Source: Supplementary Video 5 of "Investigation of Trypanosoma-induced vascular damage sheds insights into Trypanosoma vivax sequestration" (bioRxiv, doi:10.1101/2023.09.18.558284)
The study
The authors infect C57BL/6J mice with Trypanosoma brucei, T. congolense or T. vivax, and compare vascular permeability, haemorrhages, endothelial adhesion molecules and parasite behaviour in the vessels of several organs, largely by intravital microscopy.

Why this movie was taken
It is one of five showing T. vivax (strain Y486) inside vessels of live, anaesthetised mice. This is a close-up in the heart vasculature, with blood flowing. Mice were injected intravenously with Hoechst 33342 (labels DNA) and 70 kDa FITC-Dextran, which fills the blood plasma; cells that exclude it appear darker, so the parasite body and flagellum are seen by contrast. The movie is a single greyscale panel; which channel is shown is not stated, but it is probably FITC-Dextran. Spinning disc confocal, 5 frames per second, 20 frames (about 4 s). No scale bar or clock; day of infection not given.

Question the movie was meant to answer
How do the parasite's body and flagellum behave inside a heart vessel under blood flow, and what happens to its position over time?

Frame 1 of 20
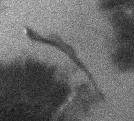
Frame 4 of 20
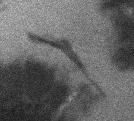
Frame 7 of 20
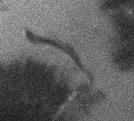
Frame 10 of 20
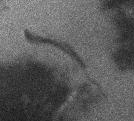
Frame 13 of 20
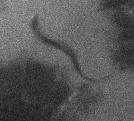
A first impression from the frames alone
The heart wall does not visibly move, so flow may be stopped, gated or phase-selected. Seen: the walls, cleft and dim tissue keep the same positions and outlines through all 20 frames while only the parasite changes shape. Established: an anaesthetised mouse heart beats several times per second, so ungated frames 0.2 s apart would normally show large shifts even with a stabiliser. Inference: the heart was arrested or nearly so, the frames were gated or chosen at one cardiac phase, or the movie was motion-corrected. Each changes the meaning of staying in place. With arrested flow no anchor is needed; with gating, frames need not be evenly spaced and motion between them is hidden. My notes used the still walls only to exclude heart motion and missed this.

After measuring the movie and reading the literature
Heart movie "under flow" may show still fluid
In the one heart movie said to show a parasite holding its place in flowing blood, the tissue does not visibly beat and the dye fades as if little fresh plasma arrives, so this movie alone cannot show that the parasite resists flow.

What could not be tested comes first. There is one heart movie, no heart rate, no timestamps, no vessel-wall marker and no movie with both dye fade and known flow. The cause of the stillness therefore stays an inference, and I did not test how well fast red cells would be detected.

A mouse heart beats several times a second, and even stabilised heart muscle usually keeps moving under a microscope. The first reader noticed that only the parasite moves. In 1 of 1 heart movie, across 20 of 20 frames, that is right. With the parasite masked, the scene drifts sideways by about 0.8 pixel and scatters by 0.1 pixel around that drift. Single regions are noisier, up to 0.84 pixel. Injected shifts were recovered to 0.03 pixel or better.

Two further measurements bear on flow. The plasma loses over a quarter of its light in four seconds without levelling off; in 3 of 3 regions a model with fresh dye arriving fits best at zero arrival. No discrete cell crosses the pool.

Several results limit this. Neither ligated pancreas movie fades, so exposure must differ, or the fade has another cause. Counts of dark dips do not track flow across movies. Lamp dimming fits poorly but is not excluded. Fast cells could smear out of sight. And if blood had simply stopped, red cells should stand still in view; none is recognisable. That last point favours a cell-free pocket or leaked fluid, and heart leakage is raised in these mice.

I put little or no plasma exchange at 65-70%: an arrested or excised heart about 40%, local stalling under a vacuum-held window 12-15%, and a pocket or leaked fluid about 15%. Real flow with stabilisation, gating, strobing or registration keeps about 30%. The Methods describe both intravital and ex vivo imaging, while the legend says under flow.

So the stopped-flow branch of the reader's list gains support; gating and registration lose some but are not excluded. The consequence is narrow: this clip alone should not be used to show that T. vivax resists flow in the heart. It does not refute adhesion, which rests also on a shear assay. The nearest paper I opened, PMC9307270, labels its movies blocked or unblocked; I found no analysis like this one in it or in the source. This is a recording condition, not new parasite biology. The uncropped raw file with timestamps and heart rate would settle it.

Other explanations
1. Beating heart pinned by a vacuum-held window, flow stalled beneath it (about 12-15%). For: the group's related paper held heart windows by vacuum (PMC9307270). Against: reviews expect residual motion.
2. Dye-filled fluid outside the bloodstream, or a cell-free pocket (about 15%). For: no red cells even standing still; extravascular dye in heart rises about 7-fold by day 8; dye surrounds cells outside vessels in pancreas movie 2; nearly all heart counts are in vessels under 10 um. Against: no wall marker; paper reports no extravasation.
3. Flow really present, with the heart well stabilised, gated, phase-selected, strobed by chance or registered (about 30% together). For: legend; ungated spinning-disc imaging of stabilised hearts exists. Against: no gating or registration found in Methods; a smooth drift was left in; fade does not level off. Chance strobing near 5 beats per second is not excluded. The fixed-pattern test for registration was inconclusive.
4. Lamp dimming or dye loss instead of bleaching. Against: a gain with fixed offset fits poorly (crossing level drifts 57 to 40). Not excluded; it would remove the renewal argument, leaving stillness and absent cells.

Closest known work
Nearest: PMC9307270 (opened, passages), same group, T. congolense. Same: dye, microscopes, vacuum-held heart windows, movies labelled blocked or unblocked flow. Differs: parasite; no heart-motion analysis in passages read.
PMC7010807 (passages): tissue about 9 mm/s in systole; gating typically required.
PMC4428079 (passages): complete immobilisation impossible without harm; beat about every 120 ms.
PMC6803816 (passages): spinning-disc imaging of a ring-stabilised beating heart; stillness alone does not prove arrest.
PMC10651106 (passages): related in vivo and ex vivo methods.
PMC11865532, PMC4263077, PMC10362154: abstracts only.
The cited protocol, De Niz and Figueiredo 2022, was not found or read. Left as new: only the measurements on this one clip and the caution they imply.

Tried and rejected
Duplicate frames: none. First registration stuck at zero, replaced. Display scaling as cause of fade: disfavoured. Thin bright line as a separately perfused capillary: it fades 25% like the pool. Fade as a flow ranking between movies: rejected, 2 of 2 ligated movies do not fade. Dip counts as a flow meter: rejected, ligated movies give more than the flowing brain movie. Noise texture as a sign of registration: inconclusive. Not run: synthetic red cells or streaks added to the movie.

